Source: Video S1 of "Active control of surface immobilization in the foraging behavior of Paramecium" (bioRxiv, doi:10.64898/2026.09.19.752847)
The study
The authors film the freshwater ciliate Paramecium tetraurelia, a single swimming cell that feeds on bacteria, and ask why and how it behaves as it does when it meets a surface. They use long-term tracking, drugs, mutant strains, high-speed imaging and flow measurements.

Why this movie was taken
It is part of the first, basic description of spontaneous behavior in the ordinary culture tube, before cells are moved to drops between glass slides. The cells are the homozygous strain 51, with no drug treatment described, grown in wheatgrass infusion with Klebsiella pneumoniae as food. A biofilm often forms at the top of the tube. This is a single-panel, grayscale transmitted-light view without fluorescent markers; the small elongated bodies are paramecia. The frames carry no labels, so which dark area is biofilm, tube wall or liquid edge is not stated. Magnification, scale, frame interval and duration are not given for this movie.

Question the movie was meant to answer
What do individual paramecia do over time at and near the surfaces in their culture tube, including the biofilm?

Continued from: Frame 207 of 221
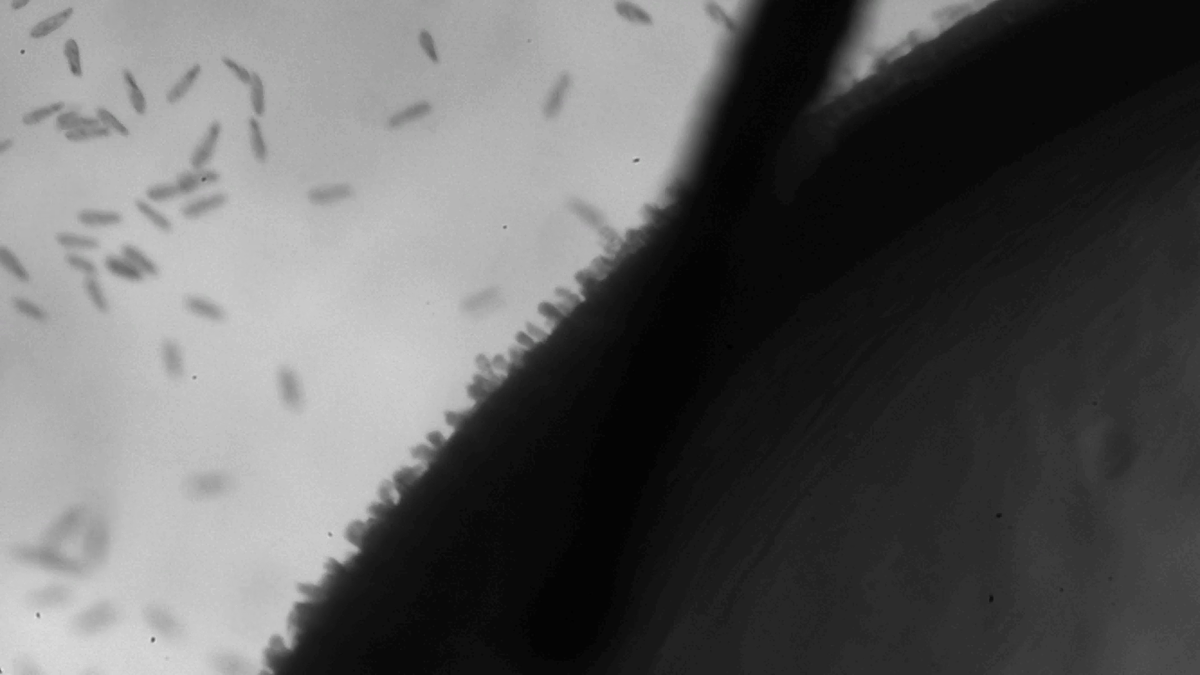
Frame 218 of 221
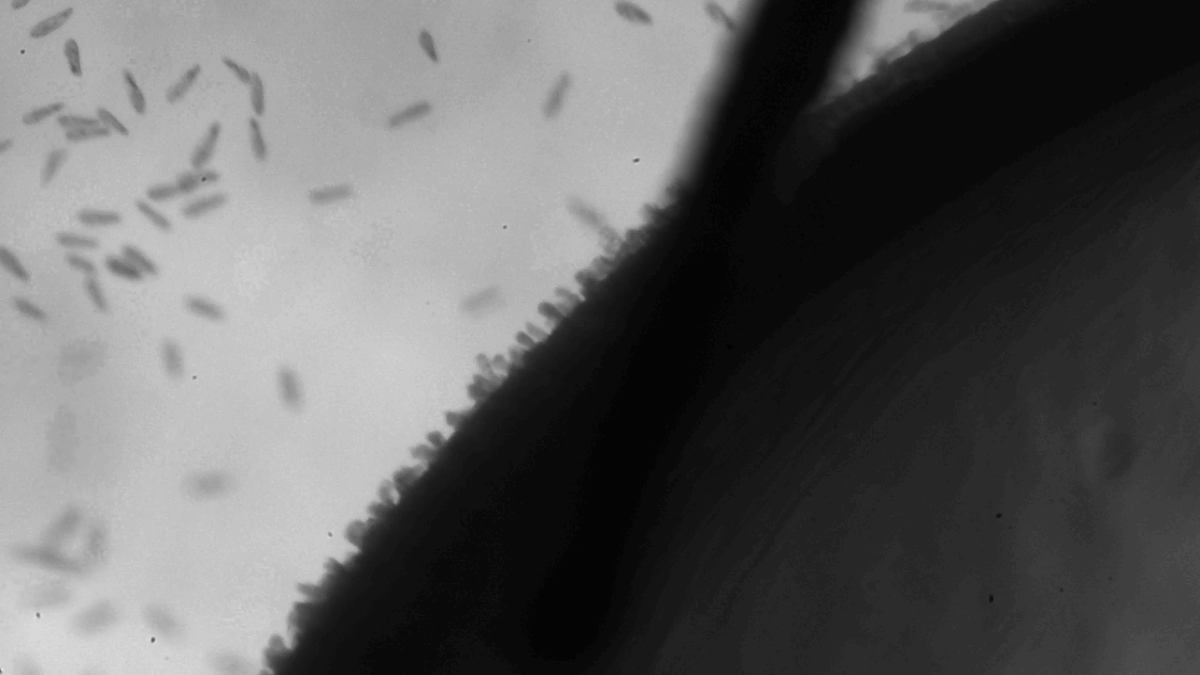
The last possible attachment does not hold: the swimmer that slowed over the upper touching cluster comes out the other side and moves on. It clears the cluster by about a body length with its long axis along its path, so its cilia are probably still beating forward. Its earlier slowing was therefore more likely weaker thrust or swimming partly along the line of sight than the start of rest. The cluster's own members keep their places.

Two very faint bodies also appear near the blurred resting cells. One enters from the field edge, while the other leaves the loose triangle of cells toward the fringe's lower end, and each travels roughly one body length or more on converging paths. The triangle's own members are all still in place afterwards, so the second was probably a deep swimmer overlapping them rather than a detaching cell. Beyond the dark bar, another swimmer comes out from behind it and glides along the field edge; it could be the cell last seen heading for the bar.

Elsewhere, resting and fringe cells hold still.

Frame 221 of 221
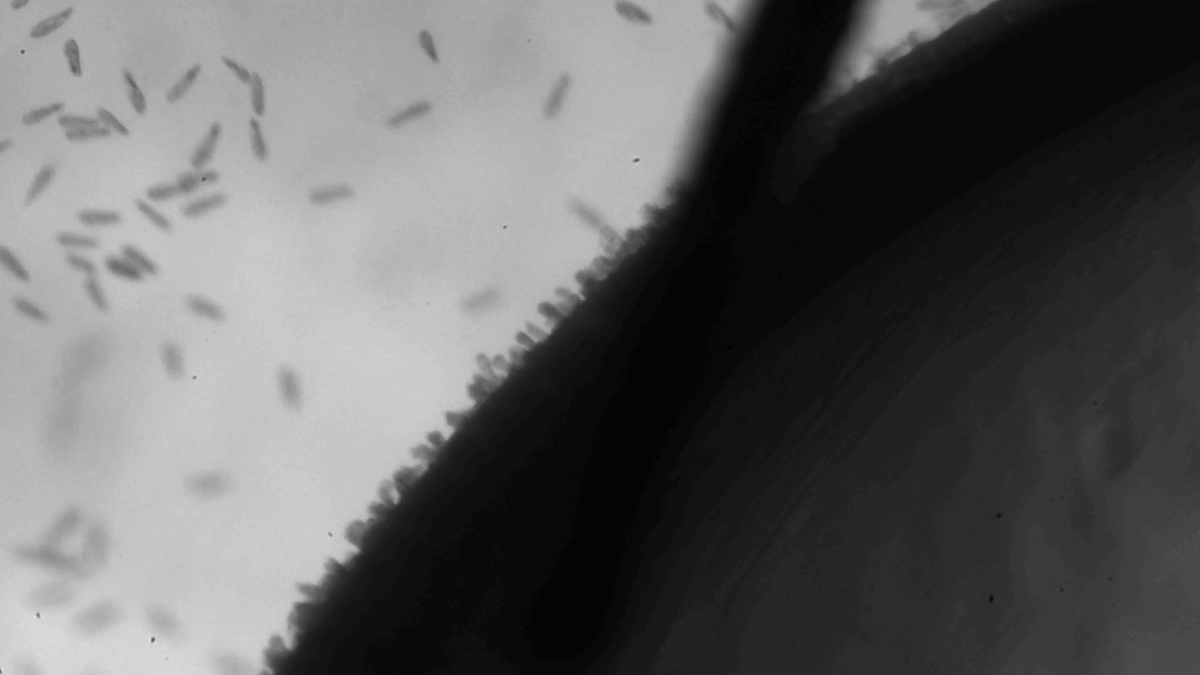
The swimmer that cleared the upper cluster keeps propelling itself forward and comes closer to the level of the resting cells. It advances about half a body length along its own axis at a steady pace, while its outline sharpens until it nearly matches its settled neighbors. Its body cilia are therefore probably still beating forward. The movie ends before it could touch the surface and either attach or back away. The other resting cells and the fringe hold their places.

Over the whole movie, most paramecia stayed at rest, each probably holding a surface itself, since isolated cells were as still as crowded ones. A minority swam past, mostly at other depths. One cell made an avoiding reaction among the resting cells, backing up, pivoting and leaving on a new course. It later pushed its front into the fringe, backed slightly, turned there, glided along the edge over its neighbors and was lost from view without being seen to settle. No settled cell clearly left. With the frame interval unknown, this may cover only seconds of rest, and whether the resting cells' cilia are stilled or still beating cannot be seen.

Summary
Paramecium* swims with body cilia and feeds with oral cilia. In other work, frontal contact can trigger calcium-driven ciliary reversal, while other contacts let a cell rest against a surface [PMC8208649]. Here, most scattered paramecia kept the same positions and angles from frame 1 to 221, and most bodies in the fringe, probably settled cells, kept their places too, a few shifting by less than a body length. One cell swam forward past a resting neighbor, then backed up by nearly a body length, pivoted about its rear and left on a new course (13–27): an avoiding reaction. It crossed the group (27–51), slowed, turned and pushed its front into the fringe by 63. It then backed slightly (64–67), stood nearly end-on (70–92), lay down and glided along the fringe over its neighbors (95–105), and was lost among them by about 123. From about frame 124, swimmers passed mostly at other depths. One came up to the resting level, slowed and bent its course but left (172–177); another was sharpening at 221. Real times are unknown.

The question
Partly answered. Individual paramecia mostly hold still at what is probably a transparent surface and along the dark edge, while a minority swim past. Frames 1, 63, 136, 190 and 221 show the same isolated, touching and fringe cells in place. Frames 51–123 show one cell approaching the fringe, probing it and sliding along it, without being seen to settle. I saw one clear avoiding reaction, away from any visible obstacle, and no settled cell clearly leaving. The movie does not identify the biofilm, show whether the resting cells' cilia are stilled or beating, or tell whether rest lasts seconds or longer, and death is not directly excluded.

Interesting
1. Isolated cells rest as steadily as touching ones, so holding still probably does not need neighbors. Moderately sure. Touching groups might still reflect preferred settling sites or attraction. Tracking arrivals at different densities, and comparing spacing with random placement, would separate these.

2. Fringe cells project from the edge and crowd there, while scattered cells appear to lie flat. Perhaps they attach by one end, which could reduce the space each needs or suit feeding. Low confidence, because the curved tube may just show flat-lying cells in profile. Side views of a flat wall with and without biofilm, plus tracer beads to map feeding flow, would test this.

3. The same cell backed strongly with nothing visible at its front (13–18), yet at the crowded edge it only slowed, backed slightly and then slid along (51–105). Perhaps the first reaction was spontaneous or met an unseen surface, while soft or crowded contact depolarizes the cell too little for a full reversal. In other work most contacts of this species with pillars cause no backing [PMC10206458]. Low confidence, from one cell. Many tracked approaches to bare, biofilm-coated and cell-covered edges, with flow mapping and calcium-channel mutants, would help.

